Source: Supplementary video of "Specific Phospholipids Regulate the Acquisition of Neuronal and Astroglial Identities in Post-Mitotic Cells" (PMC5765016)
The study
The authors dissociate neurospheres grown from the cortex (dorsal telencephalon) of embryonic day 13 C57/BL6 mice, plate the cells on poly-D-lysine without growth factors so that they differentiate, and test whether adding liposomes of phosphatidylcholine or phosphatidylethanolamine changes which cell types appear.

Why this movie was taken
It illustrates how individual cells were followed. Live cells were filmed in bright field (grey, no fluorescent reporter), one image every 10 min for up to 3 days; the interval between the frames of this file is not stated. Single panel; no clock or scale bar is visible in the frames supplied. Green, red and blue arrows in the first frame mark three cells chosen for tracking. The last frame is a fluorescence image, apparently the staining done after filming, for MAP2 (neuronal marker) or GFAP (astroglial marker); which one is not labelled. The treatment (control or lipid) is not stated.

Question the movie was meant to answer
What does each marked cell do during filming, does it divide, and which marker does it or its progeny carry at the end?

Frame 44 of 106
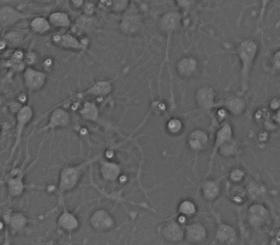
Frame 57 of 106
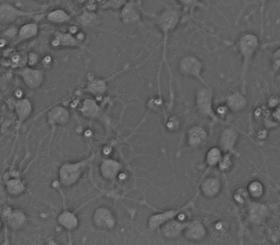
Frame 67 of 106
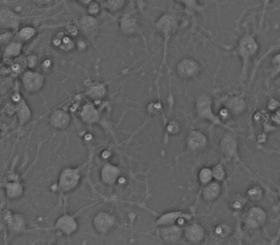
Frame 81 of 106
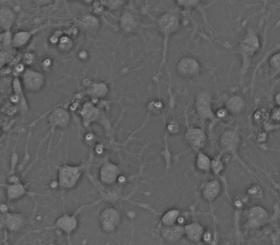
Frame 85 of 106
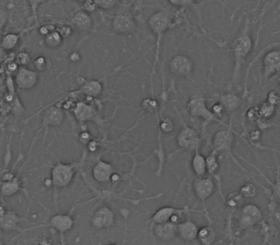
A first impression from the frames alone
A dead body is moved steadily toward another one and then parked beside it. The two refractile bodies keep nearly the same separation until about frame 30. The gap then closes gradually, with most of the change between about frames 55 and 88, to roughly a third of its starting value, and it holds there. Mainly the lower body moves, leaving the paired cells along a line where fine processes lie. Nearby refractile bodies, such as the one stuck to the second tracked cell, do not make this journey. Directed motion followed by a stop does not fit simple diffusion. Possible causes are pulling by a retracting process, actin flow under a bound particle, or early corpse gathering by a neighbour. No microglia are expected in such cultures, so an amateur phagocyte among progenitors or astroglia would matter. The transport is seen; the cause is a guess.

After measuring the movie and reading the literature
Two bright debris-like bodies approach and stay close
In one film of young mouse brain cells, two small bright bodies that look like cell debris shifted, both of them, until they almost touched and stayed so; what moved them was not shown, and living cells dragging dead ones has already been filmed in very similar cultures.

Cultures of differentiating neurospheres contain small bright refractile bodies, probably debris of dead cells. The first reader saw one such body being moved to another and left there.

The tests of cause come first, because they did not succeed. If living processes carry debris, bodies touching processes should be the ones that move. A simple measure of bright structure around each body did not separate the seven movers from the eight others, and two static bodies lie against cells. The marked progenitor's process turned by only about ten degrees, mostly after the upper body had made most of its journey, and its angle did not follow either body. A granule that seemed to travel with the upper body could not be tracked. These measures are crude and miss very thin fibres, but they leave the mechanism untested.

The approach itself is real. With stage motion removed, the gap falls from about 36 px at frame 30 to about 12 at frame 88 and stays at 12-14 px, while three reference bodies hold still to within about 0.3 px. It is a shared approach, with closing shares of 12.5 px for the upper body and 11.0 for the lower. Directed motion is supported for one of fifteen long-tracked bodies, the upper one. The lower body's whole-film path and the whole-film separation do not differ from random expectation. The window in which the gap shrinks in nine of nine intervals was chosen after looking. Seven of fifteen bodies move at least 8 px, so movement is common.

I still favour passive displacement of stuck debris by rearranging processes, at about even odds, because neighbouring bodies stay fixed and fibres lie near the pair. Collection by a phagocyte is less likely: the pair does not converge on any of four measured cell bodies and no engulfment is seen, although each body does come closer to some cell. A chance meeting is not excluded. Pulling by the progenitor before division fits poorly.

In the parts read, the paper does not discuss this; Fig. 2a shows only the close pair, uncommented. Figures 1-5 and the supplement text were seen. The nearest known work filmed astrocytes, and one neuron, pulling dead cells by their processes in cultures from E14 mouse cortical neurospheres (PMC3312890). What remains new is one pair of unidentified bodies in an uninjured three-day culture, without a known collector. That is of little weight until labelled corpses and a membrane dye show what, if anything, pulls.

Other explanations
(a) Corpse gathering by a non-professional phagocyte, about 0.2. For: filmed in closely similar cultures (PMC3312890). Against: the pair does not converge on any of 4 measured somata (upper body: 21 to 24-26 px from the MAP2+ cell above, 22 to 39 from the left cell, 53 to 37 nearer the red-arrow cell; lower body: 45 to 37 px nearer the MAP2+ cell, 46 to 38 nearer the progenitor, away from the red-arrow cell), and no engulfment is seen. For it: each body does come nearer to some soma.
(b) Unbiased wandering with a chance meeting, about 0.15. For: whole-film separation p=0.11-0.16, lower body p=0.53-0.57, one post-hoc pair. Against: upper body p<0.001.
(c) Actin flow or a surface-bound particle on an unseen lamella, about 0.08: not testable at this resolution.
(d) Retraction of the progenitor's process before mitosis, about 0.04. Against: upper body moves from about frame 40, process angle uncorrelated, bodies not drawn in when the cell rounds at 88-91. The lower body does drop about 4 px then, roughly its own largest step, and it does end 8 px nearer that cell.
(e) Drift, focus or replacement, about 0.03: static bodies and continuous tracks argue against it despite frame jitter of up to about 4 px and an 11 px sideways shift around frames 85-86.

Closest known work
PMC3312890 (opened; passages read). Same: cells from E14 mouse cortical neurospheres, differentiated without mitogens, time-lapse; astrocyte processes adhere to dead cells and drag them toward the cell body (Fig. 3A, Video S1 legends); a neuron pulls a dead cell by a process (Video S5 legend). I read the legends, not the videos. Differs: 8-10 day cultures, scratch injury, an identified collector and engulfment. Left as new: only that two debris-like bodies ended side by side in an uninjured 3-day culture, with no collector identified, n=1 pair. 
Abstracts only, not opened: PMC5299216 (bead carried by lamellipodial actin, fibroblasts) and PMC7667883 (astrocytes extend processes to microglial debris).

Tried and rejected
Process contact as predictor of movement: no separation between 7 movers and 8 others. Bright-arc score is crude and also counts somata, so a negative is weak. Progenitor process swing as driver: too small, too late, uncorrelated; only the shaft at 24-28 px was measured, not the tip. Granule co-movement: tracker lost it. Whole-film separation test: not significant. Coupled velocities of the two bodies: r=0.24 and -0.13, no rigid tether shown. Tracks 'debris_c' and 'ul' of a check hop between objects and were replaced by an independent linker. Fluorescence registration is weak (correlation 0.27 and 0.36). Upper-left cluster as a repeat: dropped.

